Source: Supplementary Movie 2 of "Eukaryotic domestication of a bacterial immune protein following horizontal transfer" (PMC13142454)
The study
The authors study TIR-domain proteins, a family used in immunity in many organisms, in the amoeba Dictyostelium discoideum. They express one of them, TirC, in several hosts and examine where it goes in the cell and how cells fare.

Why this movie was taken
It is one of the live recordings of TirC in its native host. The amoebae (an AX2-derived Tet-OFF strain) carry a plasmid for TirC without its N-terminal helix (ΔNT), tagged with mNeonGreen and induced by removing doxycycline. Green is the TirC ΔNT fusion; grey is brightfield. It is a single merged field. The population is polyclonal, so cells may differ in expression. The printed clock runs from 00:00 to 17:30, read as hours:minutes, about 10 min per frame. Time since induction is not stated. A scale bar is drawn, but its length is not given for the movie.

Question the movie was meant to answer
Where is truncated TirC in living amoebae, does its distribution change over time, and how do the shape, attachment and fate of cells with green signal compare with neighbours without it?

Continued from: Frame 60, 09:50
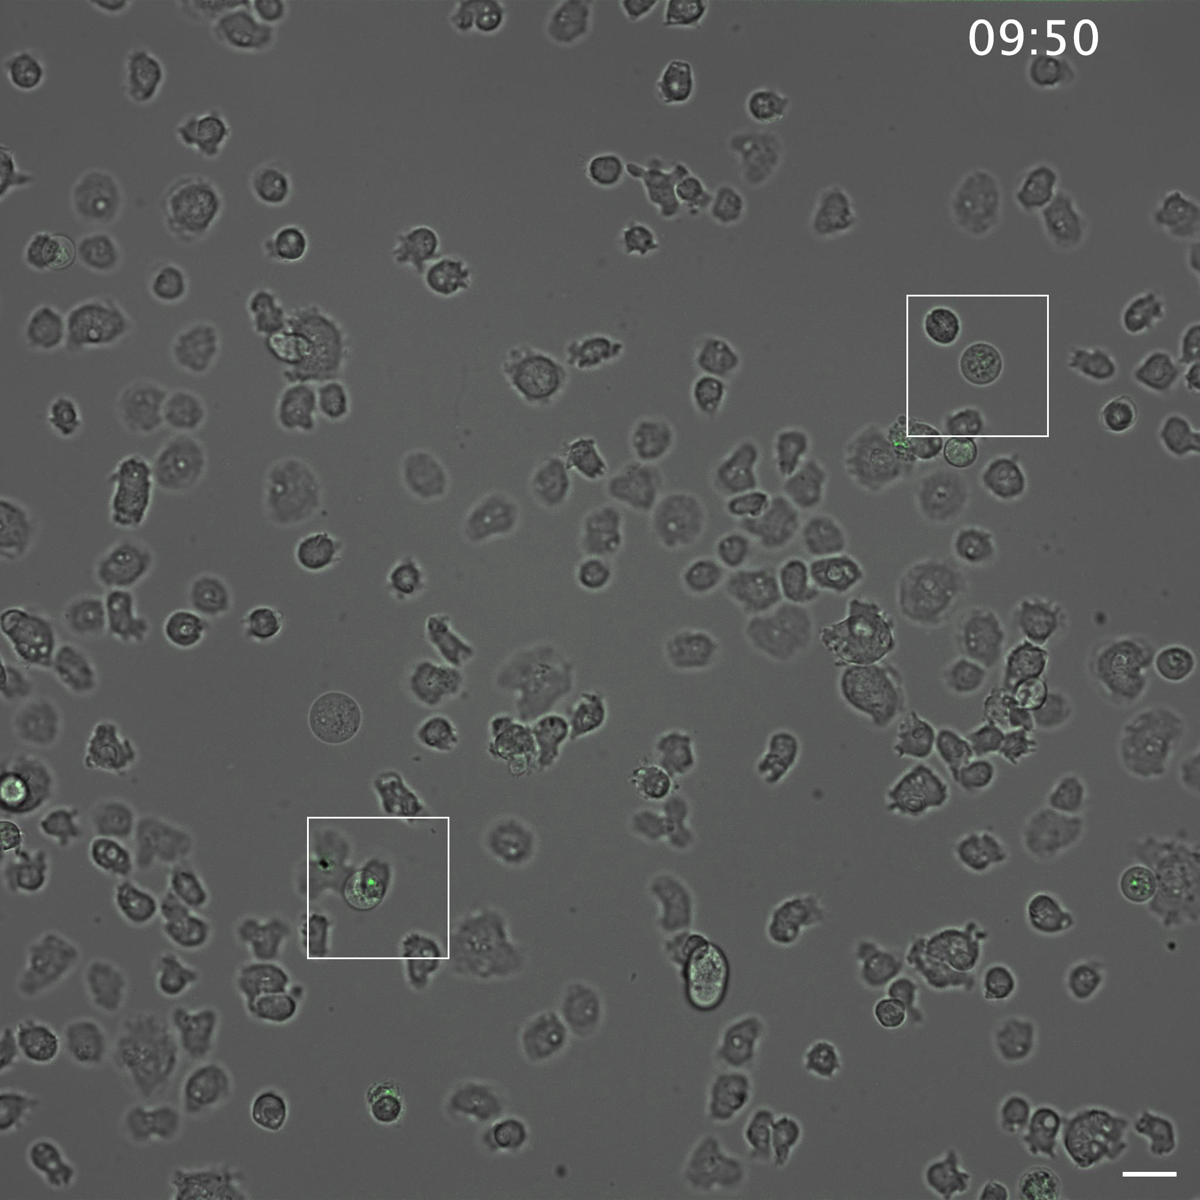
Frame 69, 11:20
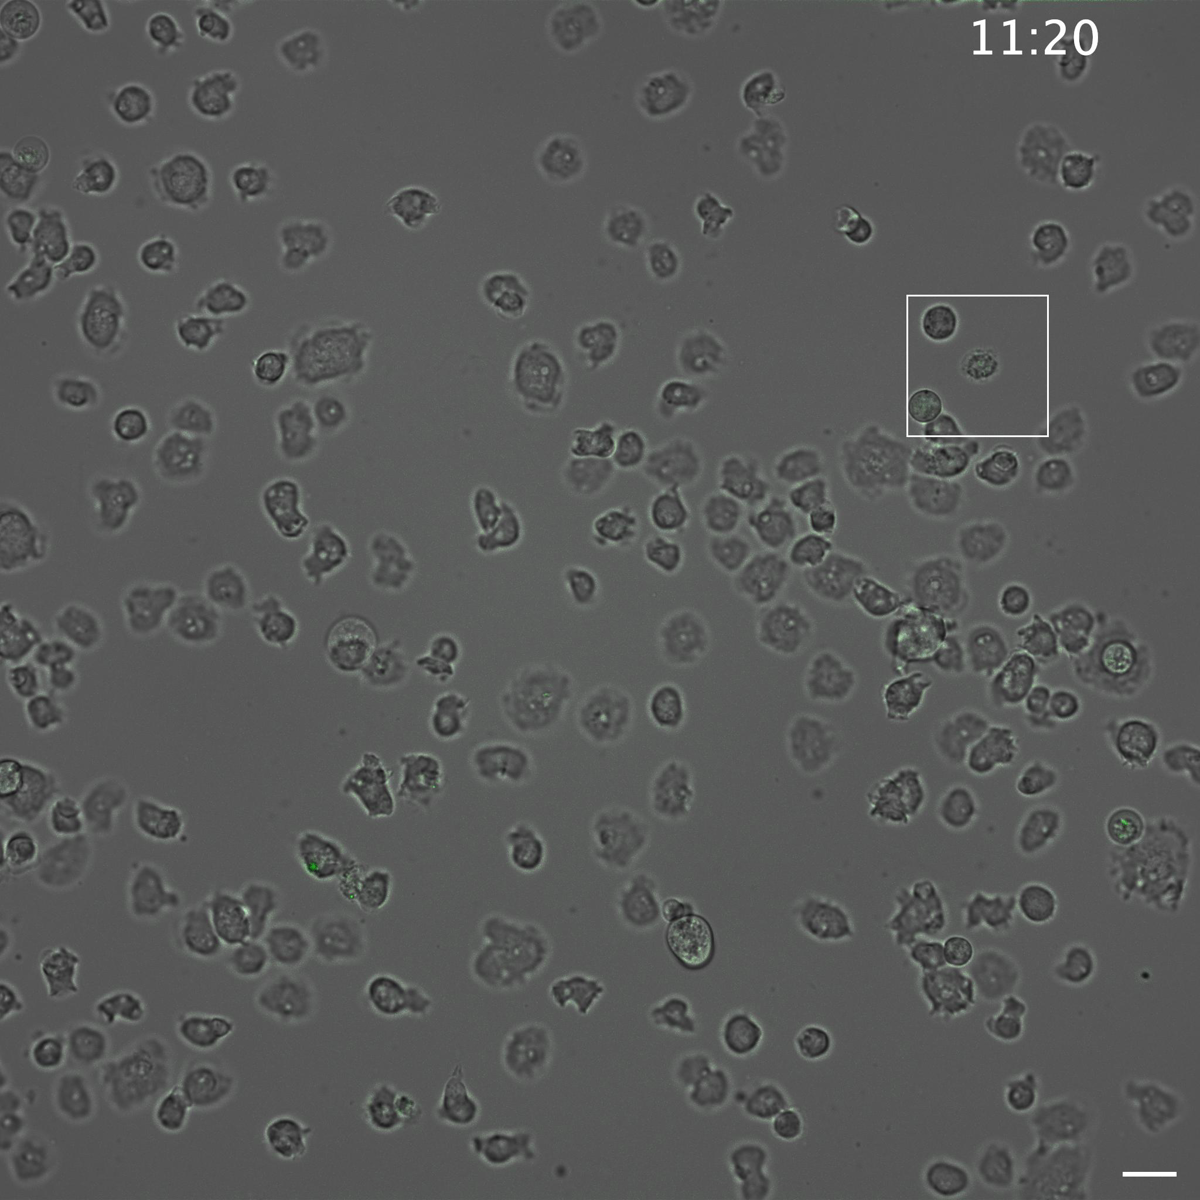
The followed TirC ΔNT-positive cell near the pale one has now collapsed, after hours of being round and intact. It is smooth at 10:20 and a granular, ragged remnant by 10:30, still holding fusion puncta, with amoebae beside it at the time. Its compact patch had already become scattered puncta at 10:00, once the overlying amoeba moved off, so stable compaction did not precede rupture. An amoeba stays against the remnant through 11:20 without visibly clearing it. The flat neighbour's bright spot predates this death, so it must have another source, probably earlier debris.

The larger cell of the other boxed pair dies as well. It is smooth at 11:00 and shrunken and ragged at 11:10, its outlined width down by about a fifth, and it keeps its puncta. It carried clear puncta in the first hours and weak ones before failing, so this is another expresser that stayed round for some nine hours. No amoeba touches it on either side of the collapse, and its dark, poorly labelled partner stays intact.

The large pale cell, motionless while untouched, shifts after an amoeba overlaps it at 10:20, yet is still round at 11:20. Contact can therefore move a weakly attached cell without quickly rupturing it. The expresser beside the large spiky amoeba also remains round, with internal puncta.

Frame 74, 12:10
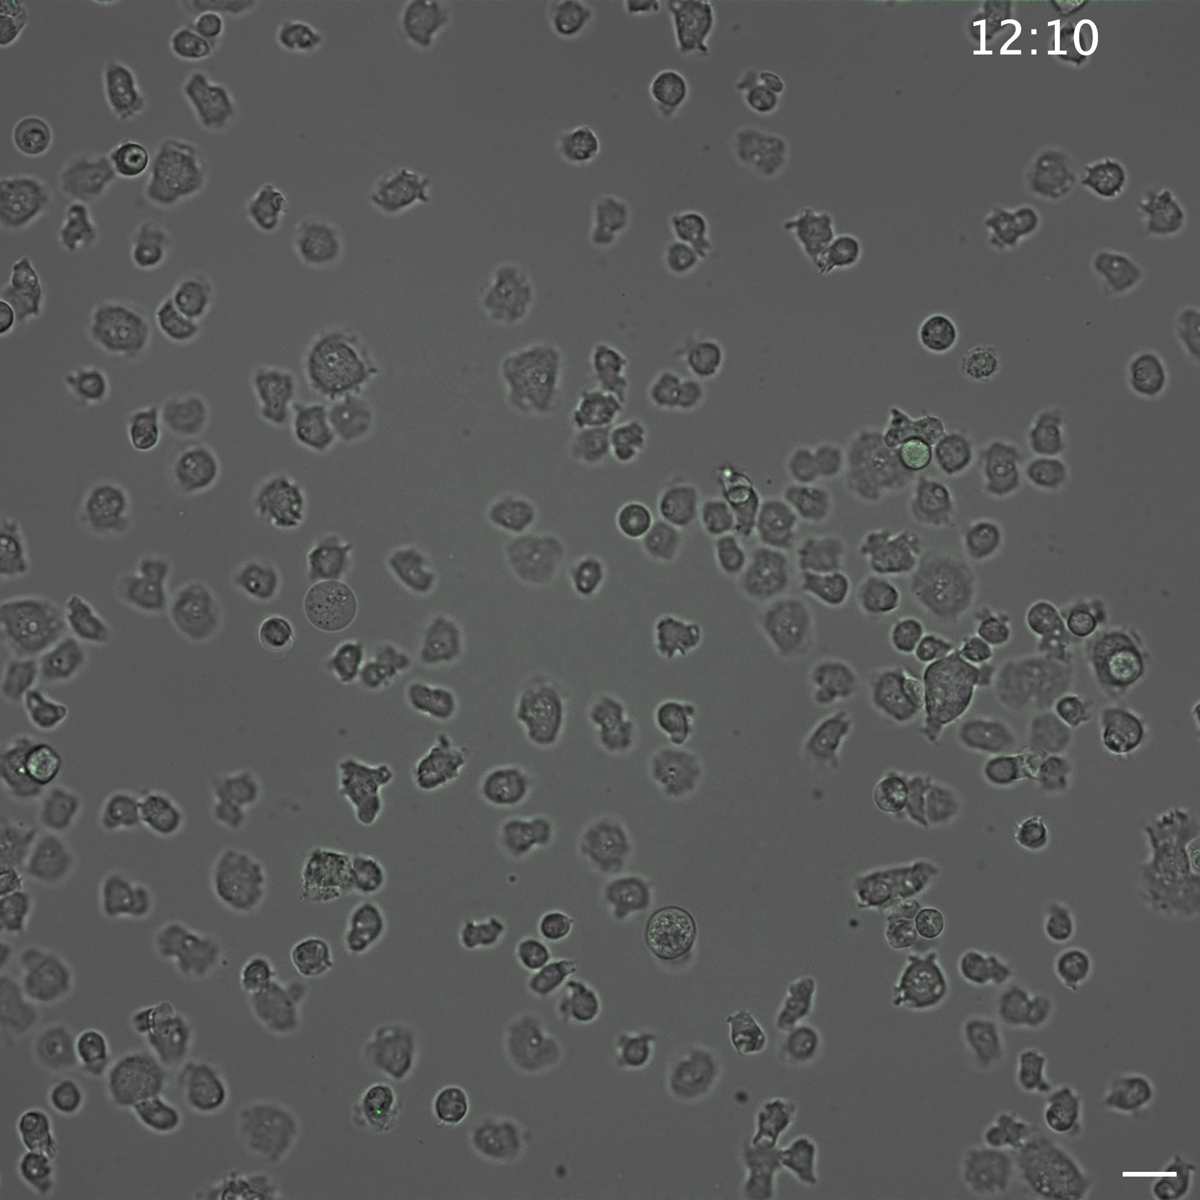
Clearance of the dead TirC ΔNT-positive cell now advances. At 11:20 its remnant lies between an amoeba already carrying bright puncta and a second amoeba. Both work against it until, at 12:10, the first is a broad, granular cell with small puncta spread over it and no separate remnant is visible. The material has probably been taken up, at least in part, although spreading over debris could look the same. The amoeba's large bright patch has also broken into fainter puncta, which fits fragmentation, digestion or a change of focus.

At the near edge of the dense cluster a living cell changes state. An amoeba that is lobed and mobile at 11:30 and 11:40 is smooth and round by 12:00 and carries faint signal at 12:10. This is probably fusion building up in a cell that was recently crawling, although at this level the signal is hard to tell from background.

The newer remnant in the boxed pair stays free, and its dark partner remains intact an hour after the collapse, again arguing against rapid spread of death. The faintly labelled round cell that lay nearby is moved into the dense cluster and is still smooth beneath a spiky amoeba. The expresser beside the large spiky amoeba shifts with it to the edge of the field, probably carried by that neighbour's traction. No new rupture of a followed expresser is clear.

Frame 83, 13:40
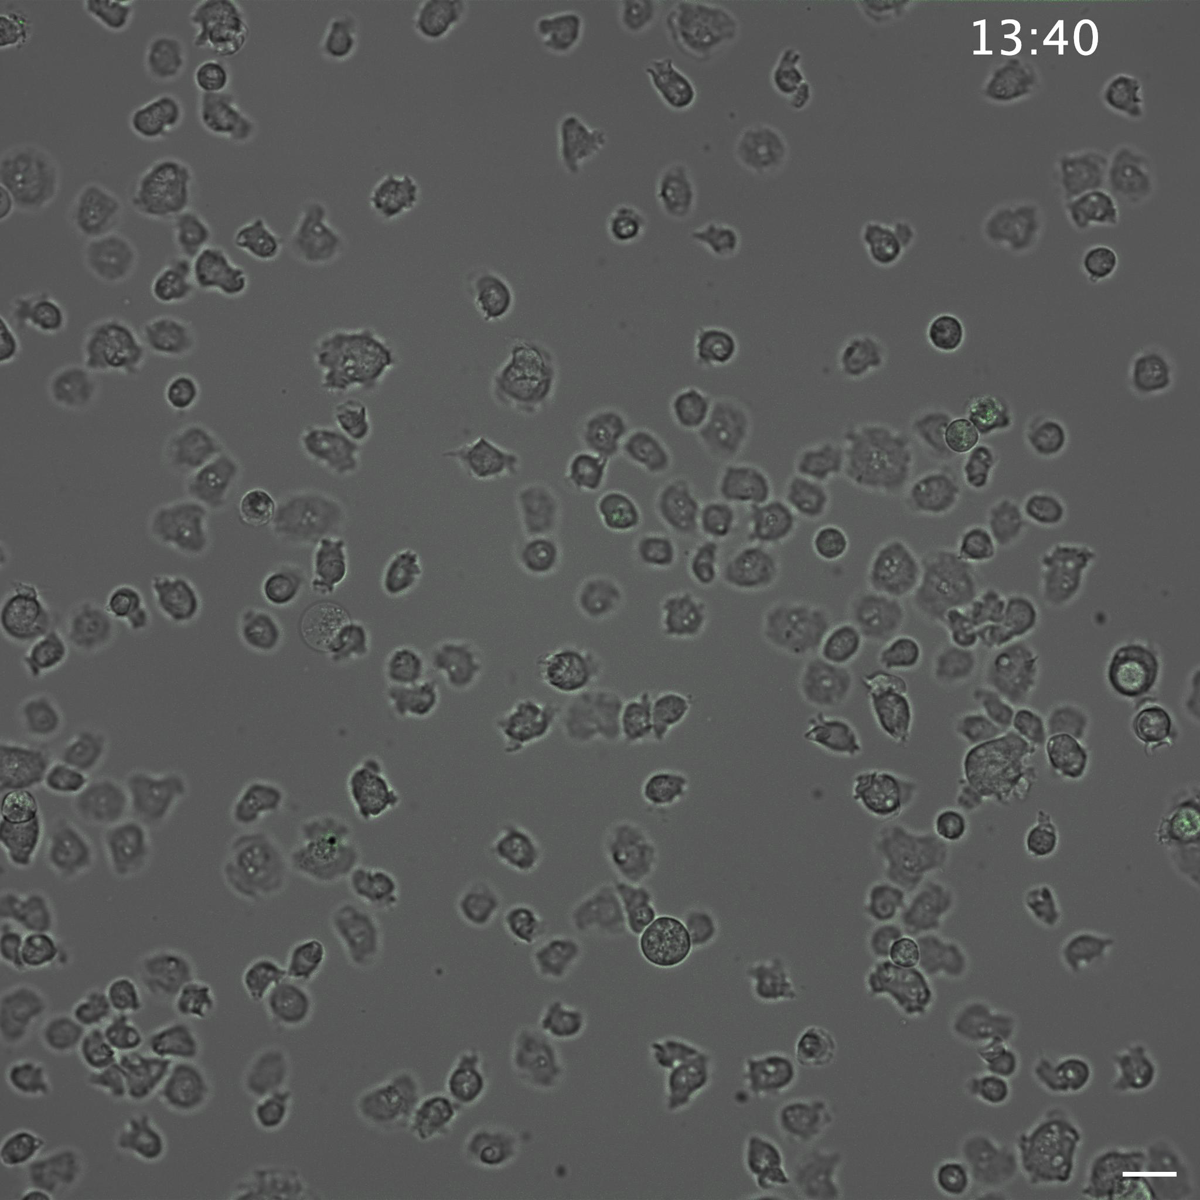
A new TirC ΔNT-positive cell declares itself in the dense cluster. The amoeba that rounded up by 12:00 has only faint signal until 12:40, then clear puncta from 12:50. It turns slightly lobed at 13:10 and 13:30, so rounding and visible fusion arrive together over about an hour and the outline is not yet locked. Protein accumulation or puncta formation above detection fits, though focus could add to it.

The amoeba that gathered the dead expresser's remains compacts them, strengthening the case for uptake. Its granules and puncta draw together as it rounds up, and from 13:10 to 13:40 the cell is spread and flat, with a dark inclusion and fusion signal inside its outline. The fusion is probably trapped in a phagosome with condensed debris.

The remnant beside the dark round cell is no longer left alone. An amoeba and the faintly labelled round cell reach it at 12:50, and it is then dragged into the cluster's edge by 13:40, still ragged and punctate, so it is towed rather than visibly engulfed. The dark partner stays intact two and a half hours after its neighbour's collapse. The labelled round cell also remains smooth.

The large pale cell keeps its size while amoebae overlap and move it from 13:10 onwards. Its rim looks fainter in those frames, which overlap or focus can explain.

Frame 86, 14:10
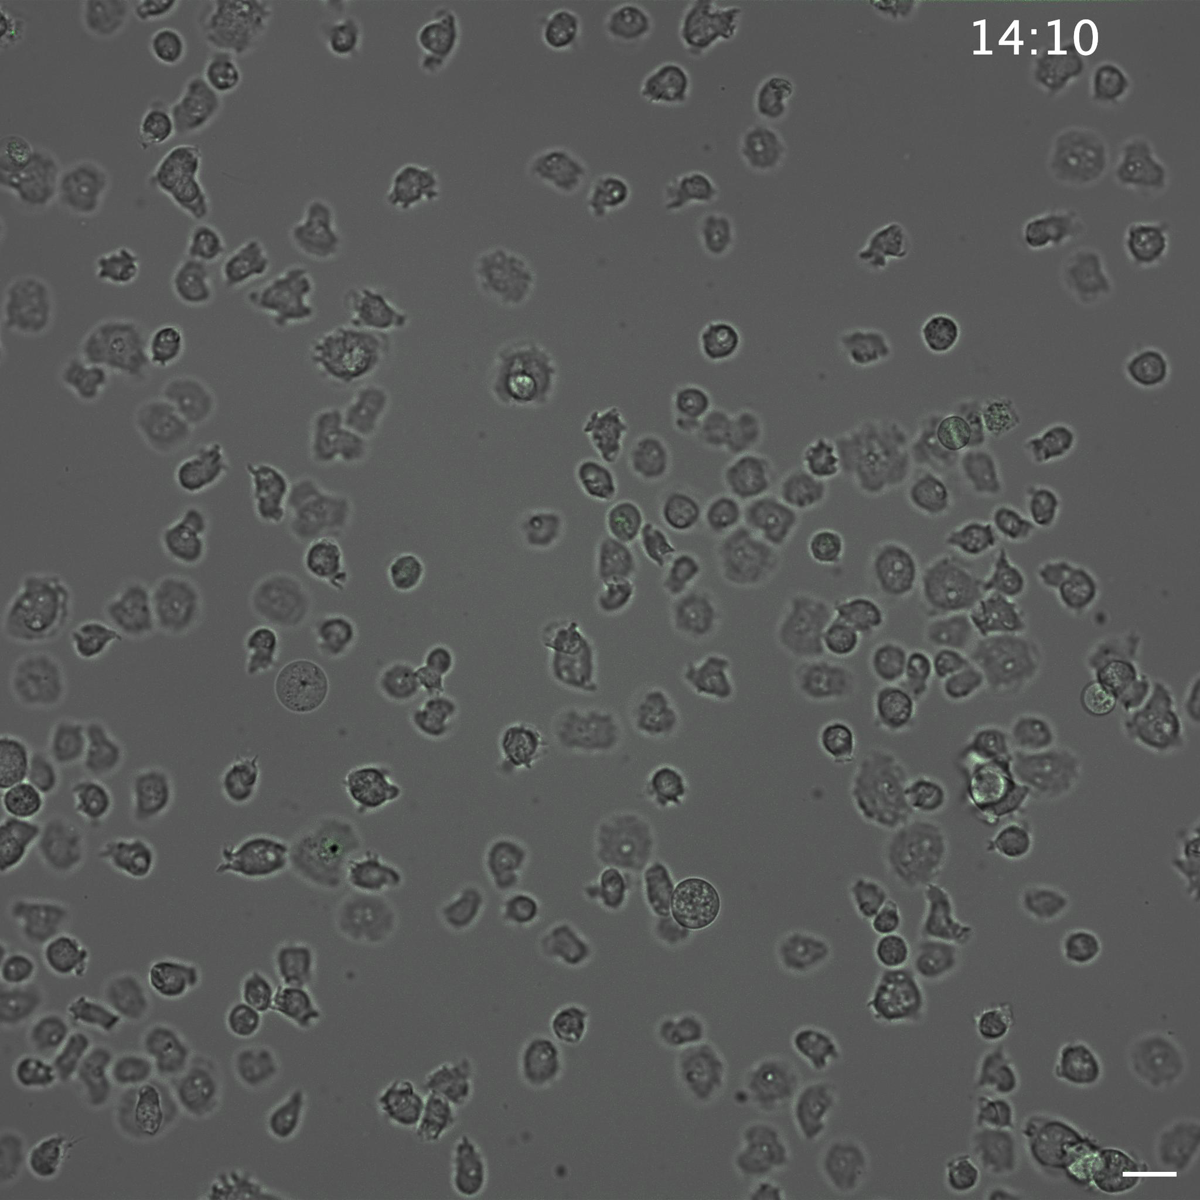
Handling of dead-cell material continues, with no clear new collapse of a followed TirC ΔNT expresser. The flat amoeba keeps its dark inclusion and nearby fusion signal while neighbours brush past, so the cargo is stably held and probably inside. Another large amoeba carries a refractile body that is less secure as cargo: it hangs as a ragged flap at the cell edge from 13:50 to 14:00 and becomes a compact bright spot over the cell only at 14:10. Its apparent signal rises only in that refractile view, so lensing is likely and material stuck outside fits at least as well as a phagosome.

The newly punctate cell in the dense cluster keeps its gathered fusion through 14:10 and becomes smoother, first oval and then nearly round. Neighbours pass without lasting contact.

Clearance elsewhere is incomplete. The punctate body at the cluster's edge remains a ragged remnant, shifted slightly among neighbours but not consumed. The labelled round cell beside it stays smooth and almost still.

The large pale cell shifts by more than its own diameter by 13:50, having been touched by an amoeba at 13:40, then stays put once alone. It keeps a thin, unbroken outline around scattered granules, so contact moved it without rupturing it.

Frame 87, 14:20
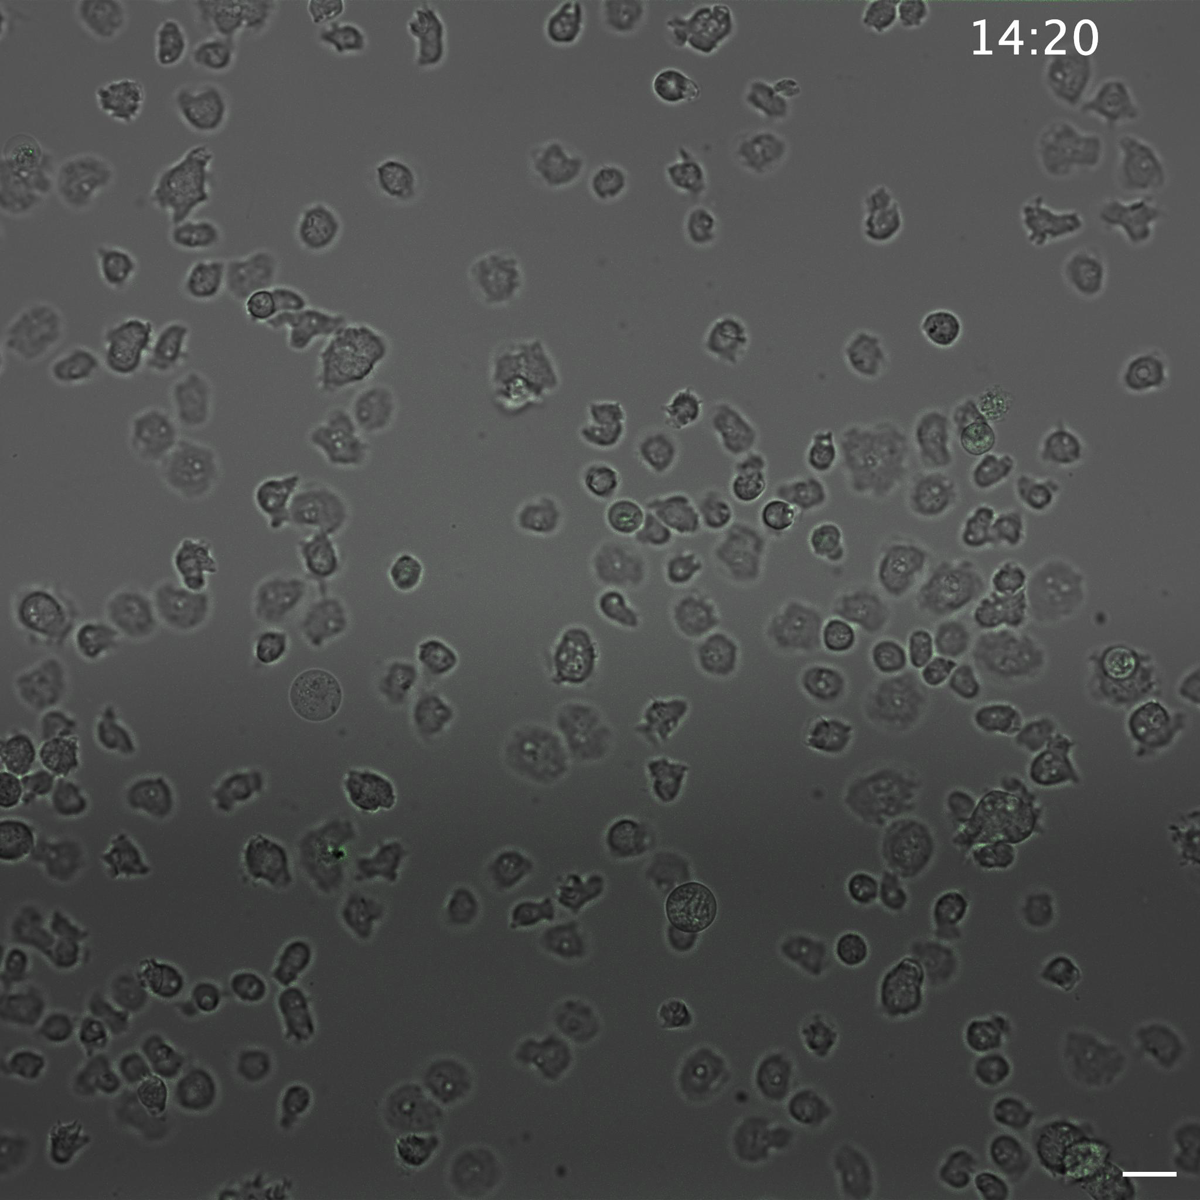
Living amoebae go on rearranging around TirC ΔNT-positive material. The flat amoeba narrows over ten minutes, but its dark inclusion, now irregular, stays with the fusion signal inside its outline. This supports cargo held in a phagosome over simple debris beneath the cell. The second cargo-bearing amoeba becomes lobed, and its refractile inclusion now sits at the cell edge. Cell reshaping probably displaced it; nothing visible shows egestion.

A labelled round cell near the far side of the dense cluster now lies within the outline of a spread amoeba, its rim still crisp. Early engulfment or simple overlap would both look like this, and earlier overlaps ended with the cell intact. Lower down, the bright round body ringed by dark amoebae is replaced by one large granular mass, so rupture, uptake or a covering cell remain possible.

The labelled cell beside the ragged remnant moves only slightly and stays smooth. The large pale cell also remains whole. Illumination darkens across part of the field, so dimming there is not physiological evidence.

